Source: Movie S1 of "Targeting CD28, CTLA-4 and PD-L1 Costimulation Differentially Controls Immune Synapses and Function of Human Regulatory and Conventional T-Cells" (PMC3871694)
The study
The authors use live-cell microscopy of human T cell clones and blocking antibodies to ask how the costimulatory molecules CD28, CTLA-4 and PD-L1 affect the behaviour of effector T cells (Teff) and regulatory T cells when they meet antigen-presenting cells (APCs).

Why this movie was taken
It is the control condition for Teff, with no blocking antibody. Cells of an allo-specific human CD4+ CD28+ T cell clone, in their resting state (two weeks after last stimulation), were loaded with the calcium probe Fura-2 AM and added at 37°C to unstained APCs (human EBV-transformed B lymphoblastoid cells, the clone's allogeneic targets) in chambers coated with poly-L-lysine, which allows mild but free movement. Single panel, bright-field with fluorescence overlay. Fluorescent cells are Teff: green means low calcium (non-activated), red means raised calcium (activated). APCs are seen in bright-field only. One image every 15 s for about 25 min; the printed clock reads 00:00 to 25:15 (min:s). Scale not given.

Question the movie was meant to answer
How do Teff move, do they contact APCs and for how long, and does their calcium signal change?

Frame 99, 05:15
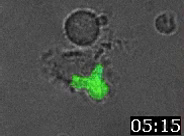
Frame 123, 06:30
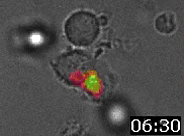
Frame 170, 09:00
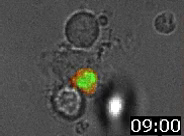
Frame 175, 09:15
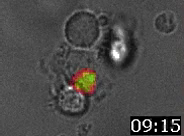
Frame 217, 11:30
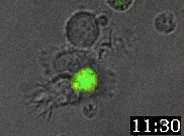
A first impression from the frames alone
The Teff stays arrested through repeated full calcium recoveries, so contact outlasts the signal. Seen: after the first rise the Teff is back at low calcium by 05:15, and again at 07:30-07:45, 11:45-13:15, 21:30-22:30 and 25:15. It never detaches or re-polarises, although it crawled quickly at low calcium before contact (03:30-04:00). Known: raised calcium promotes T cell stopping. Inference: calcium may start the stop but not be needed continuously to hold it. LFA-1/ICAM-1 adhesion, a calcium memory longer than about 90 s, or a trap between two cells could hold it. The same resting ratio accompanies crawling before contact and immobility after it.

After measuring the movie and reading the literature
T cell stays put while its calcium flickers
One T cell that had stopped at a target cell stayed round and almost still through all six measured dips of its calcium signal to the level it had while crawling; the paper's own figures and other work already show that contact and calcium can come apart.

The cause of the hold was not tested: no movie or passage I read removes calcium, or blocks LFA-1, in a control effector T cell after contact. What can be checked is whether the cell moves off when its calcium falls.

It does not. One T cell crawls, meets a flattened B-cell target near 04:00, flashes red and stops. I measured its colour, position and outline at 102 time points. Before contact it is green, elongated (aspect ratio 2.1) and moves about 6 px per image. From 07:30 it is round and moves about 0.5 px. In 6 of 6 low-calcium dips, the longest seven to eight images, it shifted at most 2.1 px and never re-elongated. Steps were 0.53 px at low and 0.60 px at high calcium, and no lag up to 90 s links colour to speed or shape. The test sees the change from crawling to stopped (p=2.5e-6) and a simulated 3-fold speed-up, but not a 2-fold one. So it shows no return to crawling, not the absence of any effect.

A fixed neighbour does not drift, and a second T cell stays green meanwhile. Two details of the first report change. At 05:15 the cell was still settling. And the granular cell arrives only near 08:30, after the stop, so a trap did not start it.

Other movies help only partly. In S3 a T cell sits on one target for 62 images with no calcium rise, but under two blocking antibodies. In S5 a regulatory T cell stays attached as calcium falls, yet moves slightly more when low (1.09 against 0.70 px), which goes against full independence.

The source paper supplies most of the answer. Fig. 4A plots a control cell whose ratio falls repeatedly, and Fig. 3A shows red, green, red, green. Blocking CD80/86 gives 18 min contacts with few calcium peaks; Fig. 7C draws long contact without activation. Adding anti-LFA-1 to the CD28/CTLA-4 blockade cut contacts from 10.45 to 4.72 min. Adhesion is thus a likely holder, but this is inferred for control cells, and PMC7049817 found that inhibiting LFA-1/ICAM-1 binding does not break formed synapses.

That paper also chelated calcium after synapse formation and found symmetry kept at 20 min, the nearest known result. PMC3784497 found no clear link between calcium and velocity in naive T cells on target cells. A short memory of recent spikes, or brief signals missed at 15 s, remains possible here. What is left as new is one image-by-image comparison in one human conjugate. Interest is low.

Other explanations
(a) Calcium memory: the cell averages spikes and would leave if a dip lasted longer. For: spikes keep returning, longest dip 1.5-1.75 min, so 0 of 6 troughs tests a longer one. Against: S3 and the CTLA-4Ig/anti-CD80/86 data hold with almost no spikes, but under antibody. About 0.2; this cell cannot exclude it.
(b) Brief or local signalling missed in the dips. For: single-image flips at 13:30-15:45; Fig. 4A troughs often sit slightly above 1.0. Against: seven low images in a row at 11:45-13:15. About 0.25, can coexist.
(c) Trap between two cells. Against: already slow (0.19-0.43 px) at 07:30-07:45, before the second cell arrives at about 08:30. But 5 of 6 troughs fall after it arrives, so it could help later. About 0.07 as sole cause.
(d) Passive sticking to poly-L-lysine or damage. Against: this cell crawled on the coat; S2 Teff move on it; no contacts with Raji cells, reported as data not shown; spikes persist. No coat-only movie exists. About 0.05.
(e) Imaging artefact. Against: a second Teff stays at hue 94-126 while this one swings 13-119. Below 0.05.

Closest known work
Nearest: PMC7049817 (opened). Mouse naive CD4 T cells on anti-CD3/ICAM-1; section heading 'Synapse maintenance is associated with actin re-organization, but not integrin activation or calcium signaling'; BAPTA left synapse symmetry intact at 20 min. Same conclusion by intervention; differs in species and artificial surface, and argues against integrins sustaining symmetry.
PMC3871694 (source, opened): same cells; contact without calcium under blockade, oscillating control trace.
PMC3784497 (opened): T cells on APCs oscillate; in naive CD4 T cells 'no clear correlation between calcium fluxes and cell velocity'. Mouse cells, COS-7 APCs.
PMC5747518 (opened): Orai1 block lowers pause frequency, not pause duration, in human T cells without antigen.
PMC5775504, PMC9942117, PMC3509022: openings only.
Left as new: one image-by-image comparison in one unblocked human Teff on a B-cell APC.

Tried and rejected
Rejected as explanations: stage drift, repeated frames, global flicker, choice of hue cut-off (a check tests 95-110), delayed effect up to 90 s, trap as the first cause.
Went against my first wording: 'no effect on speed' (2-fold change not detectable); S5 steps larger at low calcium; 05:15 recovery belongs to a cell still settling; integrin result in PMC7049817.
Not possible: raw 340/380 ratios, faster sampling, calcium or LFA-1 block in control, coat-only control. Searches 24 and 34 gave nothing closely relevant.

